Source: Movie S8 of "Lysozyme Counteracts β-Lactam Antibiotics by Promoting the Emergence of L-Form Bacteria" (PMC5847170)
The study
The authors examine how antibiotics that act on the cell wall, and enzymes that degrade it, affect Gram-positive bacteria in osmoprotective (isotonic) medium, including whether bacteria switch between the walled state and a wall-deficient state called the L-form.

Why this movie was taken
It is part of the tests with mammalian phagocytic cells. Murine macrophage-like RAW-Blue cells were mixed with walled Bacillus subtilis (strain YK2267, ispA mutant, carrying aprE::mCherry) and kept together overnight at 37°C in DMEM without antibiotic. The mixture was then placed in a glass-bottom dish under isotonic NB/MSM medium with 0.2% agar and penicillin G (200 µg/ml according to the matching figure), and held at 30°C for several hours before imaging. This medium can support wall-deficient bacteria but is harmful to macrophages. Single phase-contrast panel; the mCherry signal is not shown. One image every 5 min; the number at top right is elapsed minutes, from 0 to 1090. Scale bar 5 µm.

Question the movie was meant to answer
What happens over time to bacteria that have been with macrophages once they are in isotonic medium with penicillin G: do their shape, number and position change, and how?

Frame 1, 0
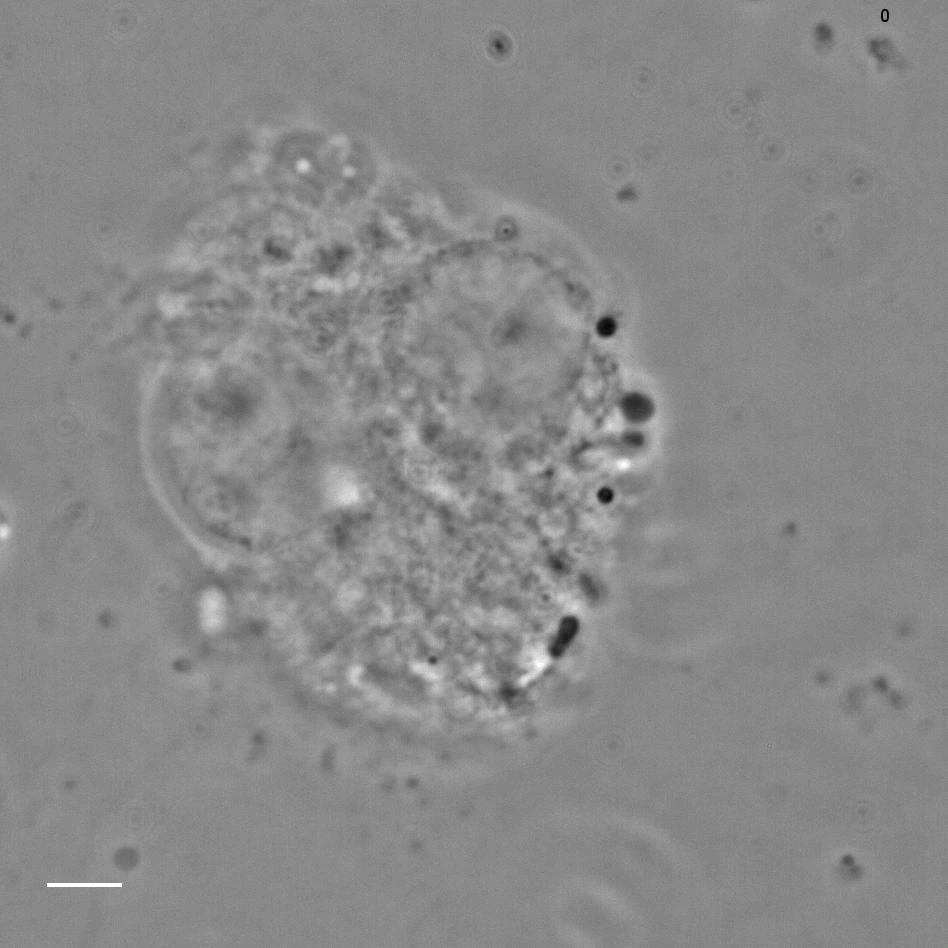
The scene pairs a phagocyte with its prey: a RAW-Blue macrophage and *B. subtilis* that shared a dish overnight. Macrophages normally engulf bacteria into phagosomes, which fuse with lysosomes and deliver lysozyme, an enzyme that cuts the peptidoglycan wall. A walled *B. subtilis* is a rod because peptidoglycan resists turgor; without it, a cell rounds up and, in ordinary medium, bursts. Isotonic medium removes that threat, and the ispA mutation limits the oxidative damage that otherwise kills wall-less cells (PMC4510147). Proliferation under penicillin would therefore probably mean L-forms, which divide by blebbing, tubulation and scission driven by excess membrane, without FtsZ (PMC4244569). Escaping the wall is a separate step: it normally needs the bacterium's own autolysins, and added lysozyme can replace a missing one (PMC10272550).

The macrophage already looks badly damaged or dead: its granular cytoplasm spreads over about 35 by 40 µm with a ragged margin, around two pale, rounded compartments that are probably swollen nuclei (one cell with two, or two cells pressed together). Along one edge lie phase-dense bodies. One, about 3 µm long and wider at one end, is probably a bacterium still partly rod-shaped; a 2 µm sphere nearby could be one that has lost its wall. The smaller, very dark spheres might be bacteria or lipid droplets. Phase contrast alone cannot show whether these bodies are inside the macrophage or stuck to it; growth will identify the living ones.

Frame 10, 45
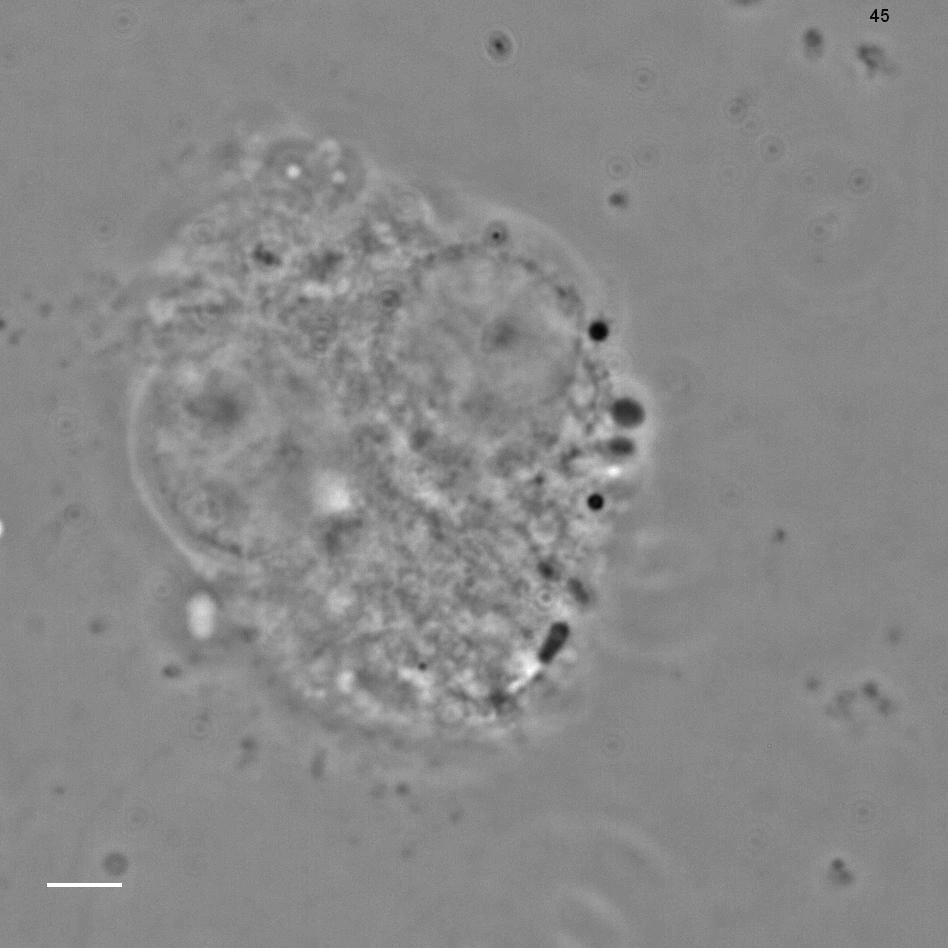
The bacteria are not yet multiplying, and the macrophage shows no sign of active life. Over 45 min its margin puts out no ruffles or protrusions and its granules hold their positions relative to one another, as the whole field drifts slightly together. This strengthens the reading that it is dead or dying, so it is probably no longer moving its contents.

The rod-like body stays about 3 µm long, though its width looks a little more even. In other work, healthy walled *B. subtilis* in rich medium at 30°C would roughly double in this time, so this cell is probably arrested, whether by penicillin, earlier damage in the macrophage or a lag before growth. The 2 µm sphere neither enlarges nor divides. The oblong body beside it looks slightly plumper, which could be early swelling or only a focus change. The two very dark spheres are unchanged, so they could still be lipid droplets or dormant bacteria.

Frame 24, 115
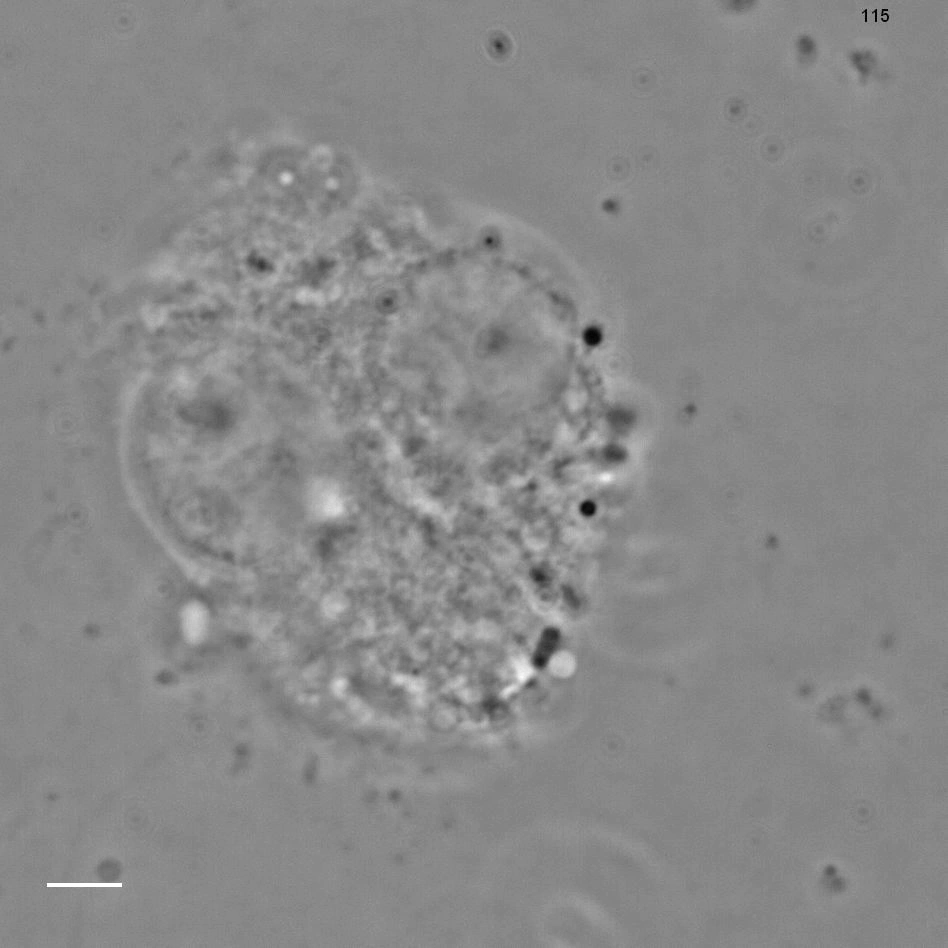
The bacteria still show no net growth, and the 2 µm sphere at the macrophage margin is suddenly damaged or displaced. It stays phase-dense and sharp-edged until about 80 min, then loses over a third of its total density within about 10 min and becomes an irregular body that still keeps more than half its peak contrast. Its oblong neighbour pales only slightly, so defocus of the whole field explains little of the loss. Partial leakage of cytoplasm would fit, as expected of a fragile, wall-damaged cell, and so would tilting or flattening of the body; complete lysis would probably have left only a ghost, so this cell need not be dead.

Beside the rod, a pale, round body expands gradually from a faint spot to nearly 2 µm. Bacterial cytoplasm is dense and looks dark here, so this is probably a fluid-filled vesicle, either a bleb of the dead macrophage's membrane or one shed by the rod, rather than a growing L-form. The rod remains about 3 µm long; a slight notch has appeared along it, which could be early constriction or damage. The two very dark spheres are unchanged.

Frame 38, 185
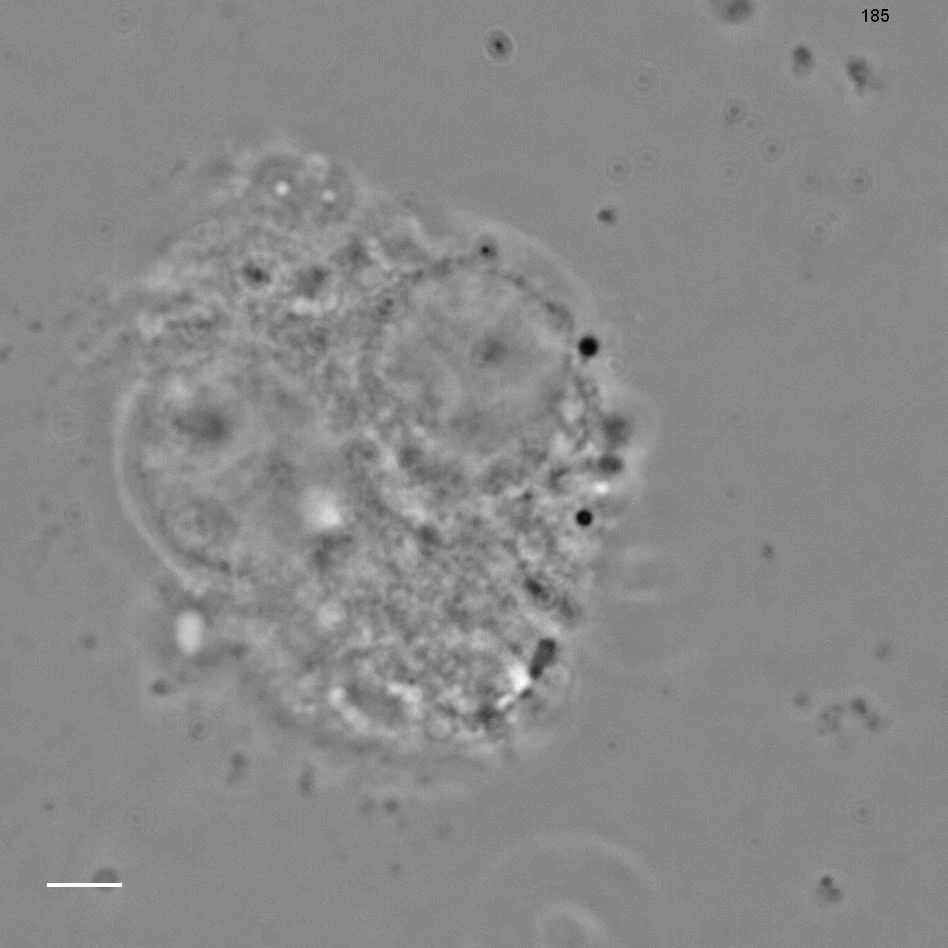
The bacteria still do not multiply, but the pale vesicle beside the rod fails, and the rod changes with it. The vesicle stays bright and about 2 µm wide until 140 min, then loses nearly all its contrast by 150 min, leaving a faint round outline. A similar pale body on the macrophage's opposite side stays bright, so focus does not explain this. A vesicle looks bright here when its contents are less refractive than the sucrose-rich medium. Its membrane therefore probably became leaky and let the medium in, which supports the earlier reading of a fluid-filled vesicle rather than an L-form.

The rod has been paling slowly since the start, and its end beside the vesicle takes a clear step down in density over the same 10 min. The vesicle could thus be a bleb of the rod's own membrane, the two failing together, although loss of a neighbouring bright object could also alter the rod's contrast. The rod remains about 3 µm long, with one end broader and the notch less distinct, so the notch has not led to division. The very dark spheres neither grow nor bud, and the macrophage remains inert.

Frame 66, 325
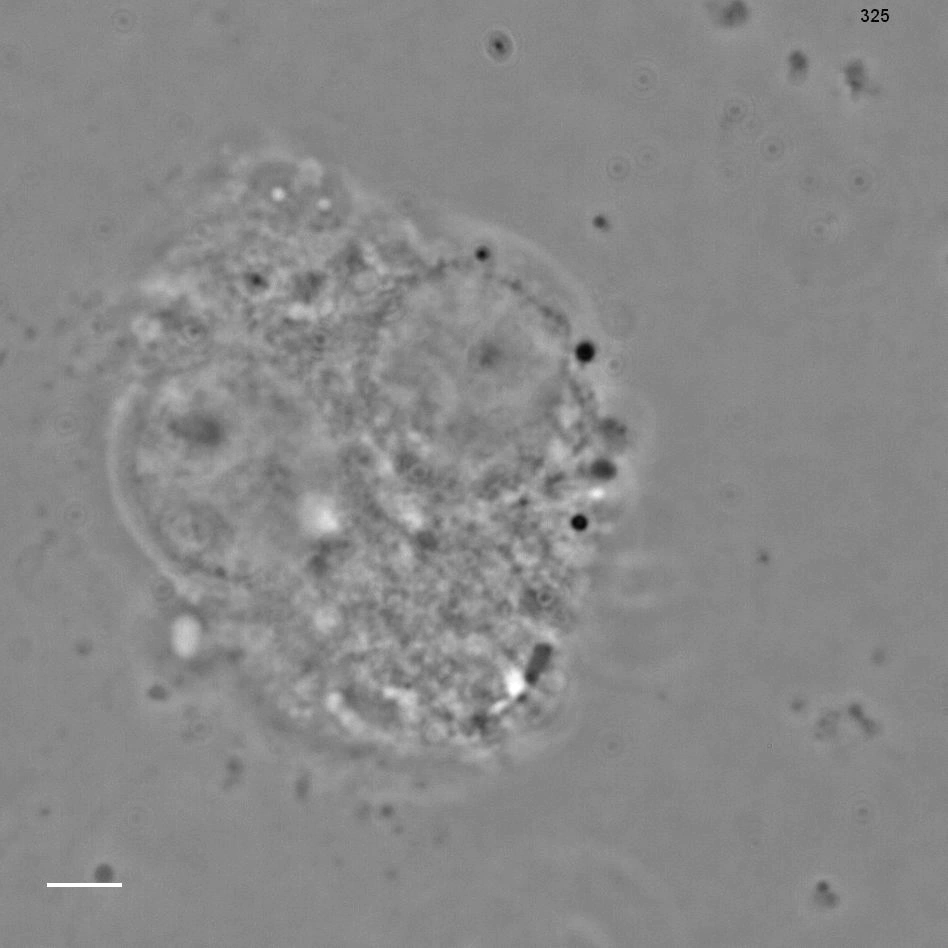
The bacteria remain in stasis for another 140 min, with no body dividing, budding or clearly enlarging. The rod keeps its length of about 3 µm and its blunt, straight outline. It therefore still has a shape-holding wall, whether or not it is alive. Penicillin mainly damages walls that are being built, so a cell that is not growing could persist like this; an emptying, dead cell inside its old wall would also fit its greyness. The notch is no longer evident, which argues against a constriction.

Two other dense bodies at the macrophage's edge near the rod fade away. A grey, elongated one nearest the margin, about the size of a short bacterium, is nearly gone by about 230 min, and a dark granule just inside it loses density gradually from then on. Both could be dying or degraded bacteria, or decaying organelles. The small ring that seems to mark the spot is fixed in the optics and is not a remnant. The oblong body at the margin becomes darker and plumper from about 300 min, too small a change to call growth. The very dark spheres are unchanged, and the macrophage's nuclei and granules stay fixed, as expected of a dead cell.

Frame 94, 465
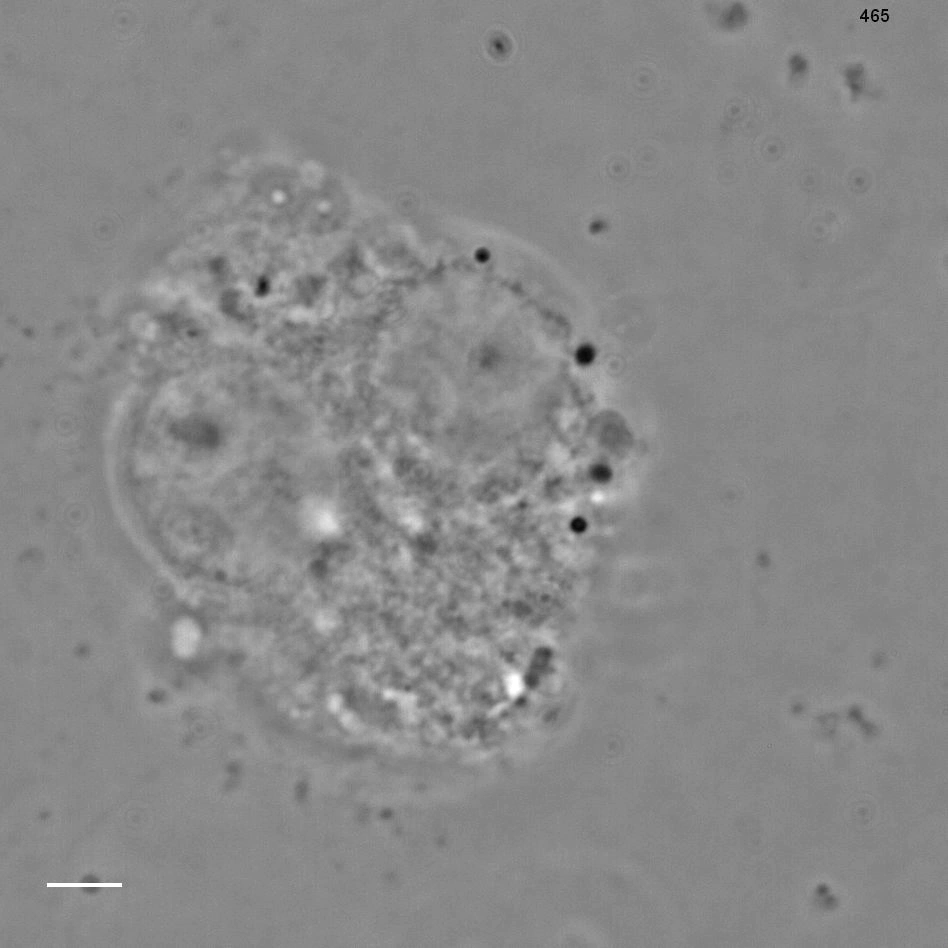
One body on the dead macrophage is now enlarging, the first sign that wall-deficient bacteria may be growing. The irregular remnant of the sphere that lost density near 80 min never disappears: by about 365 min it is a pale, rimmed round body, and between about 440 and 465 min it fills in to a smooth grey sphere nearly 3 µm wide. This continuity makes it probable that the cell survived. Rounding while pale fits passive swelling, but the later gain in density fits new cytoplasm better, unless the body also moved into focus.

Across the macrophage, a dark granule in the cytoplasm grows denser, most clearly after about 420 min, and lengthens from a dot to about 1 µm; by 465 min soft grey bodies lie beside it. These could be L-forms emerging from a damaged bacterium, but no connection or division is visible. A third very dark sphere, over the rim of a nucleus, has also sharpened from a blur to 0.9 µm, so part of this darkening may be slow settling into focus.

The rod stays about 3 µm long and looks more segmented, without separating, so its wall still seems to hold its shape. The other two very dark spheres do not change.

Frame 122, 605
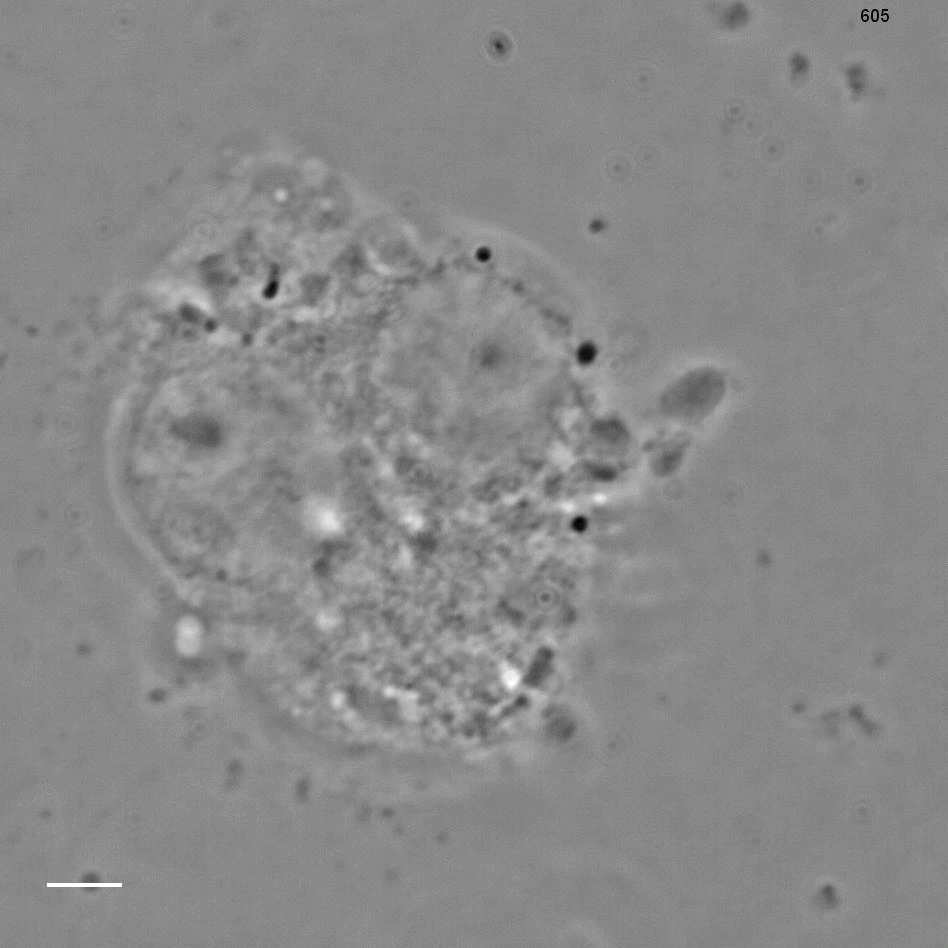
Bacteria at the macrophage's margin are now growing and multiplying as L-forms, which weakens the passive-swelling explanation. The 3 µm sphere, or a cell hidden behind it, pushes out small lobes by 490 min. By 500-510 min a dense body lies outside, joined to it by a pale neck, while the sphere becomes smaller, so cytoplasm probably flowed out through the neck. The body stretches to about 5 µm by 535 min, then within the next 5 min rounds up further out, with small beads trailing toward the macrophage. A walled cell could not round up so fast; membrane tension probably did this when a hold on the cell broke. By 605 min it is an oval of about 4.5 by 2.5 µm, beside a second body of over 2 µm.

This fits growth by surplus membrane synthesis, with irregular extrusion and scission that penicillin cannot block. The sphere has regained size, and its oblong neighbour flattens and pales. Another grey body enlarges beside the rod, and others around the dense granule across the macrophage, which itself lengthens to a short rod of about 1.3 µm, so several sites are probably reviving. The rod and the very dark spheres show no clear change.

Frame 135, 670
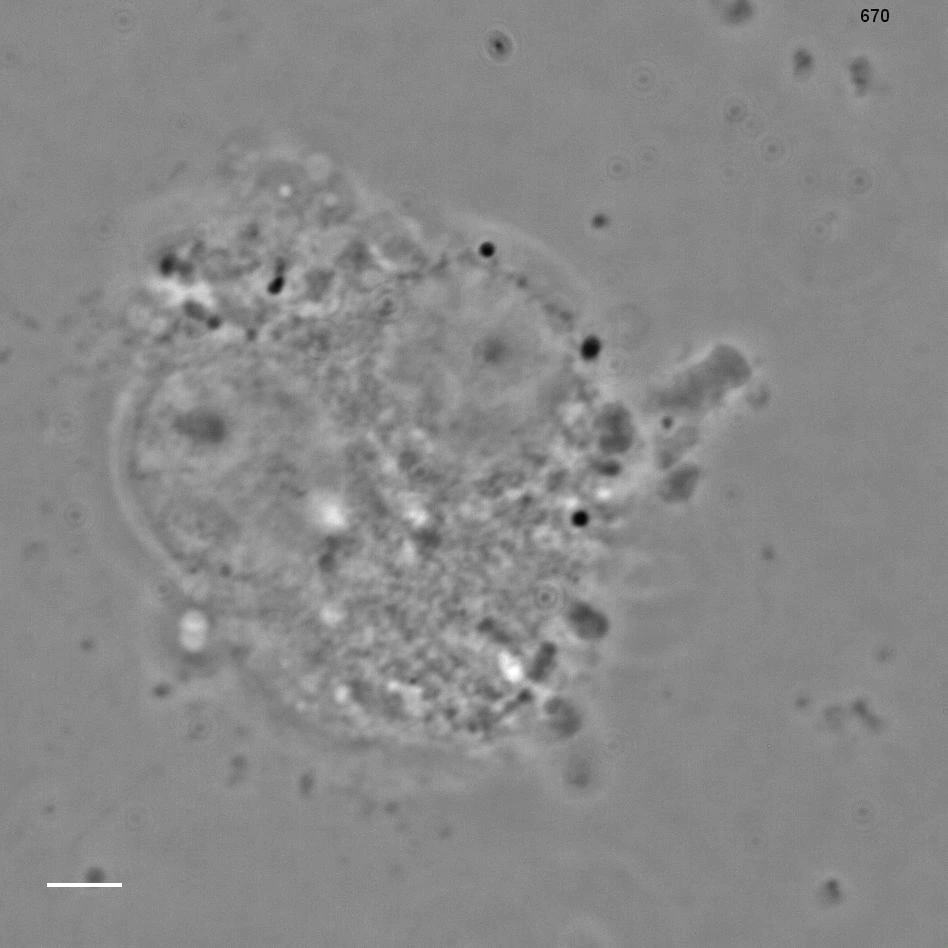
The L-form population keeps expanding under penicillin, now at several places around the dead macrophage. The large oval outside the margin stretches from about 4.5 to nearly 7 µm while keeping its width of a little over 2 µm, and a small body lies off its outer tip by 670 min. Its projected area rises by about a quarter in 65 min, so its volume is probably increasing and this is more than a change of shape. Beside it, where there was one main body, there are now a pale body, a darker one and a small bead, which fits irregular scission, although the separation itself is not resolved. The sphere at the margin enlarges and becomes lobed, while its oblong neighbour shrinks.

At the margin near the rod, a faint body seen at 605 min darkens by about 625 min and reaches nearly 3 µm. That is fast for growth from nothing, so it was probably extruded from deeper in the remains or moved into focus. A fainter body also appears beyond the grey one beside the rod, and another darkens across the macrophage. The rod keeps its size with no visible link to these bodies, so it is not evidently their parent.

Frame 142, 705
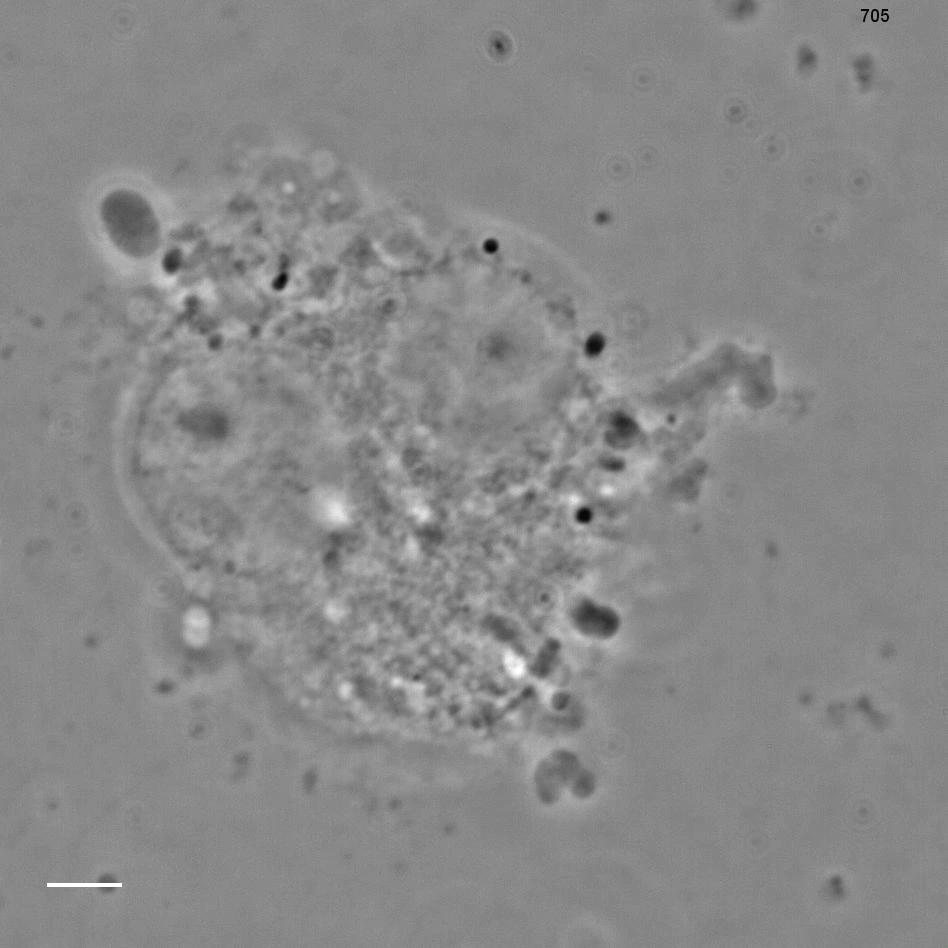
The L-forms are now multiplying on both sides of the dead macrophage, and those across from the rod have broken out. Beside the dense granule, a smooth oval of about 3.6 µm appears just outside the margin between 685 and 690 min, while the grey bodies next to the granule rearrange. So large a cell cannot have grown in 5 min; it was probably squeezed out from the remains, or an existing cell moved into view. By 705 min it is about 4.4 µm long and covers a third more area, faster than growth alone would readily explain, so it may be flattening, or cytoplasm may still be flowing in from a hidden part.

Beyond the rod, the faint body sharpens, becomes two-lobed by 680 min and then a cluster of at least three lobes. This fits surplus membrane driving irregular division, although scission is unresolved. The long L-form thins and bends, its outer end swelling into a lobe, as a wall-less cell can, and the lobed sphere at the margin draws together into a denser body with a pointed tail.

The rod does not join in. One of the very dark spheres at the margin is no longer quite round, at about 1.5 by 1.2 µm; the others are unchanged.

